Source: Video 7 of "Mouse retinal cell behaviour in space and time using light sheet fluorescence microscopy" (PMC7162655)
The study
The authors develop light-sheet fluorescence microscopy for the mouse eye, imaging fixed and live retinas in three dimensions, in normal development and in disease models, and compare it with confocal imaging of flat-mounted tissue.

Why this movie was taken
It is one of three example tracks from a test of live imaging inside cells. Retinas from Lifeact-EGFP mice (P4/5, healthy, uncleared) were dissected, cut into quarters, mounted in agarose and filmed live. Lifeact-EGFP labels filamentous actin; bright signal, shown here in white, is actin-rich. The authors followed actin-rich bundles in endothelial cell bodies at the sprouting front of the growing vessels. This is a small crop around one bundle, tracked by hand in Fiji/ImageJ; the magenta circle and line appear to be the tracking overlay. The caption gives 7 min; the full recordings were 40 min at one frame per minute, but the interval in this clip is uncertain. No scale bar or clock is visible.

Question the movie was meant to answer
Can a single actin-rich bundle be followed over time in the living retina, and how does it behave?

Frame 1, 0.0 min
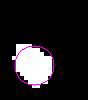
At postnatal day 4 to 5, the mouse retina is still building its first vessel layer. In other work, endothelial cells have been shown to spread outward from the optic nerve over a template of astrocytes (PMC2912336), with VEGF guiding the tip cells at the front while stalk cells follow and form the tube. Both depend on filamentous actin: parallel filaments support filopodia, branched networks push out lamellipodia, and contractile actomyosin shapes the cell body and pulls on its junctions. Actin networks are dismantled or renewed at very different rates, from seconds to hours or longer (PMC10638096). A fast-turning network therefore lasts only if assembly keeps pace with loss, whereas a stable, crosslinked one could persist for minutes with little renewal. Either kind can be carried, and a fast one can also move by growing at one side and shrinking at the other. Lifeact-EGFP, which in the retina is largely restricted to endothelial cells (PMC3480364), reports where filaments are dense.

At the start, the endothelial cell holds its actin in one compact, continuous accumulation, slightly longer along one diagonal, with no filopodium-like extension resolved. It does not resemble the long, thin cytoplasmic bundles seen in fixed tip cells of this mouse line (PMC3480364), though a cluster of them could blur into one mass. The cell's edges and neighbours are not visible, so the bundle cannot be placed relative to the leading edge or a junction. The signal is saturated or thresholded, which hides individual filaments and differences in actin density. One frame cannot show whether the bundle is stable, assembling or moving.

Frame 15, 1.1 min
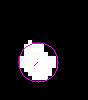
The actin bundle persists as one compact mass, but it loses some of its outline and shifts slightly. Actin-rich signal disappears from its trailing sides, including a corner that projected at the start, while a thin margin appears on the opposite side. The result is a bundle roughly a fifth smaller in area, with its centre displaced by about one original image pixel, as the short track line records.

Loss on one side and gain on the other is what net disassembly and assembly at opposite edges would produce. Myosin-driven pulling, flow within the cortex, or movement of the whole cell could shift the bundle just as well, and a small drift of the retina in agarose cannot be excluded without neighbouring structures for reference. The apparent shrinkage may reflect filament loss, but edge pixels near the threshold, or a bundle tilting out of focus, would look the same. So far, the bundle is traceable across one small step, with no sustained direction established.

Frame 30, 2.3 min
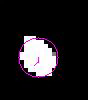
The actin bundle keeps its detected area while moving again, so the apparent shrinkage in the last interval did not continue. Its area is about the same or slightly larger. The front and rear margins have both advanced by about a tenth of the bundle's length, as expected if the whole structure is carried along by actomyosin pulling, cortical flow or cell movement. Balanced assembly at the front and disassembly at the rear could look identical, and tissue drift still cannot be excluded.

The second step partly continues the first, but the path bends, giving a net displacement of about a fifth of the bundle's starting width. This hints at persistent movement but is too small to establish it. Actin-rich signal also broadens at the forward corner and partly fills a notch on one flank, perhaps through local filament remodelling, though changes this small could be edge noise. One edge element of intermediate brightness suggests saturated contrast rather than strict thresholding, with density inside the bundle still hidden, so a steady area does not show that the amount of actin stayed the same.

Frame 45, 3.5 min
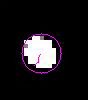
The actin bundle advances again while becoming smaller. Actin-rich signal withdraws from the trailing end by about a fifth of the bundle's length, while the foremost edge stays put. One forward shoulder fills in, the opposite corner thins, and the detected area falls by roughly a quarter.

Net disassembly at the rear with some assembly at the forward shoulder would fit, as would myosin drawing the rear inward and compacting the filaments. Compaction should raise density, but saturation hides that. A simpler reading fits as well: the bundle could be carried forward while its detectable outline shrinks all round, because forward travel would cancel the retreat of the front edge and double the apparent loss at the rear. That overall shrinkage could be filament loss, or dimming through bleaching or a bundle leaving focus. Rigid tissue drift alone cannot change the area, but drift combined with dimming could give much of this pattern, so selective rear disassembly is not established.

A third step in the same general direction brings net displacement to about a third of the bundle's starting width, strengthening the case for persistent movement. Since area has fallen, recovered and fallen again, the bundle is probably changing shape or density as it moves.

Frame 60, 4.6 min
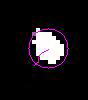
The actin bundle now moves mostly by being carried as a unit, and it makes its largest step so far, about a quarter of its starting width. All four of its margins advance in the same sense, while its area falls only slightly, by roughly a tenth. Last interval's loss has therefore not continued at the same rate.

Such coherent movement fits transport by actomyosin contraction, cortical flow or displacement of the cell body more simply than growth at one edge matched by loss at the other, although fast turnover could mimic it. Drift of the retina also explains whole-bundle translation well. Drift alone would not reshape the bundle, however, and its rear tapers as one shoulder is lost, probably through local filament remodelling or a tilt in focus.

The path bends sideways, but it keeps its general heading and has not doubled back, with net displacement now about six tenths of the bundle's starting width. The bundle thus advances persistently at uneven speed. The tiny projection at one corner is too small to call a filopodium.

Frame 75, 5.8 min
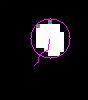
The actin bundle keeps travelling mostly as a unit, and its leading side broadens as it goes. Its rear and the main body of its front both advance by about two original pixels while its flanks barely shift, and the tapered rear is carried along largely intact. Area holds steady or rises slightly, so the forward move costs no obvious actin-rich signal. A forward shoulder that was cut away in the last frame is now filled, probably by local assembly or by filaments being rearranged or tilting into focus.

The path turns back from its sideways bend, and the last two steps are clearly longer than the first three. Net displacement is now nearly eight pixels, about the bundle's own width. Treadmilling that far would require replacing most of the structure within minutes. That is feasible for actin, but carriage by actomyosin contraction, cortical flow or cell movement remains simpler. Tissue drift could still contribute. The earlier corner projection has not persisted, which argues against a stable protrusion.

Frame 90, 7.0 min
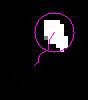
The actin bundle keeps advancing, but more slowly than in the last two steps, and it narrows and becomes more elongated than at any earlier point. Actin-rich signal withdraws from one trailing flank and is cut away beneath it, while the forward margins gain about half as much. Detected area falls by roughly 30%, the largest loss yet, leaving a slanted body about 1.7 times as long as wide, with a thin rear corner, lying across the latest direction of travel. Its length hardly changes while its width falls by about a quarter, so the loss is mainly from the sides. Net disassembly on that flank, or myosin drawing filaments into a tighter band, could both do this. Dimming or partial exit from the focal plane remains possible, because a dimmer flank would drop out first, but drift within the plane cannot explain the change in shape.

Net displacement is now about equal to the bundle's starting width, along a path only slightly longer: the path bends but never doubles back. The bundle can therefore be followed as it moves and changes shape until the recording stops with it still detectable, so its disappearance is not seen. It is probably carried by cortical flow or cell movement, though tissue drift still needs a fixed reference to exclude.

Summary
In other work, endothelial cells at the retinal sprouting front use filamentous actin to protrude, contract and move. An actin-rich bundle lasts only while assembly or retention of filaments offsets their loss. Here Lifeact-EGFP reports one bundle within an endothelial cell body, starting as a compact mass at 0 min.

From 0 to 3.5 min the bundle moves about a third of its starting width. It travels as a unit at 2.3 min, then advances while its detected area shrinks at 3.5 min. From 3.5 to 5.8 min it takes longer steps, largely as a unit, while its outline changes. By 7.0 min it has slowed somewhat and narrowed into a slanted body, about one starting width from its origin. Its detected area recovers briefly but ends at less than half the starting value.

Carriage by cortical flow, actomyosin pulling or cell movement, combined with local filament loss or compaction, probably explains this. Tissue drift could contribute to the movement, and dimming, tilt or partial exit from focus to the shrinkage.

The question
The movie partly answers the question. A single bundle can be followed in the living retina: one actin-rich object appears in all seven time points, with overlapping positions that leave little doubt about its identity. The companion tracks show 30 and 40 time points for 30 and 40 min, so these seven probably came one minute apart and first to last spans about 6 min, slightly less than the labels suggest. The 2.3, 3.5, 5.8 and 7.0 min frames show persistent but bending movement with changing shape, and the last shows the clearest elongation.

The movie does not reveal the mechanism. The crop lacks the cell outline, vessel front and a fixed reference, while saturation hides filament density. Without a scale, true speed is unknown. The track ends with the bundle still detectable, so its full lifetime is not shown, and one hand-tracked example cannot show typical behaviour.

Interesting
1. The bundle covers about 1.7 to 2 times the distance after 3.5 min as before. Rising contractility or a release of attachment could speed it up, but so could drift. Drift is a real concern: in the 40 min companion track, a neighbouring strand moves the same general way as the bundle, so much of that motion appears shared by the tissue. Confidence is moderate for the change and low for the cause. Track several bundles against fixed landmarks, with and without blebbistatin.

2. Detected area falls by more than half, with the largest late losses at 3.5 and 7.0 min. The first could be shrinkage all round during forward travel, and the second narrows the bundle from its sides. This could mean disassembly, compaction or dimming. Bleaching alone is not a ready explanation if exposure was shared, because the bundle in the 40 min track did not shrink steadily over 40 time points. In the 30 min track the bundle brightens, then fades and shrinks while taking longer steps, which suggests that loss and faster movement may go together. Confidence is moderate for the loss of area and low for the loss of filaments. Measure unsaturated total intensity through the full depth alongside a volume marker, and photobleach part of the bundle to assess turnover.

3. The bundle's long axis lies across its net path throughout, not just at the end. It might be a contractile arc carried sideways: in migrating cultured cells, transverse arcs lie parallel to the leading edge, move toward the nucleus and disassemble before reaching it (PMC3718327). Confidence is low, because the shape is coarsely resolved. Image at higher resolution with myosin II and membrane markers, and relate the movement to the leading edge.

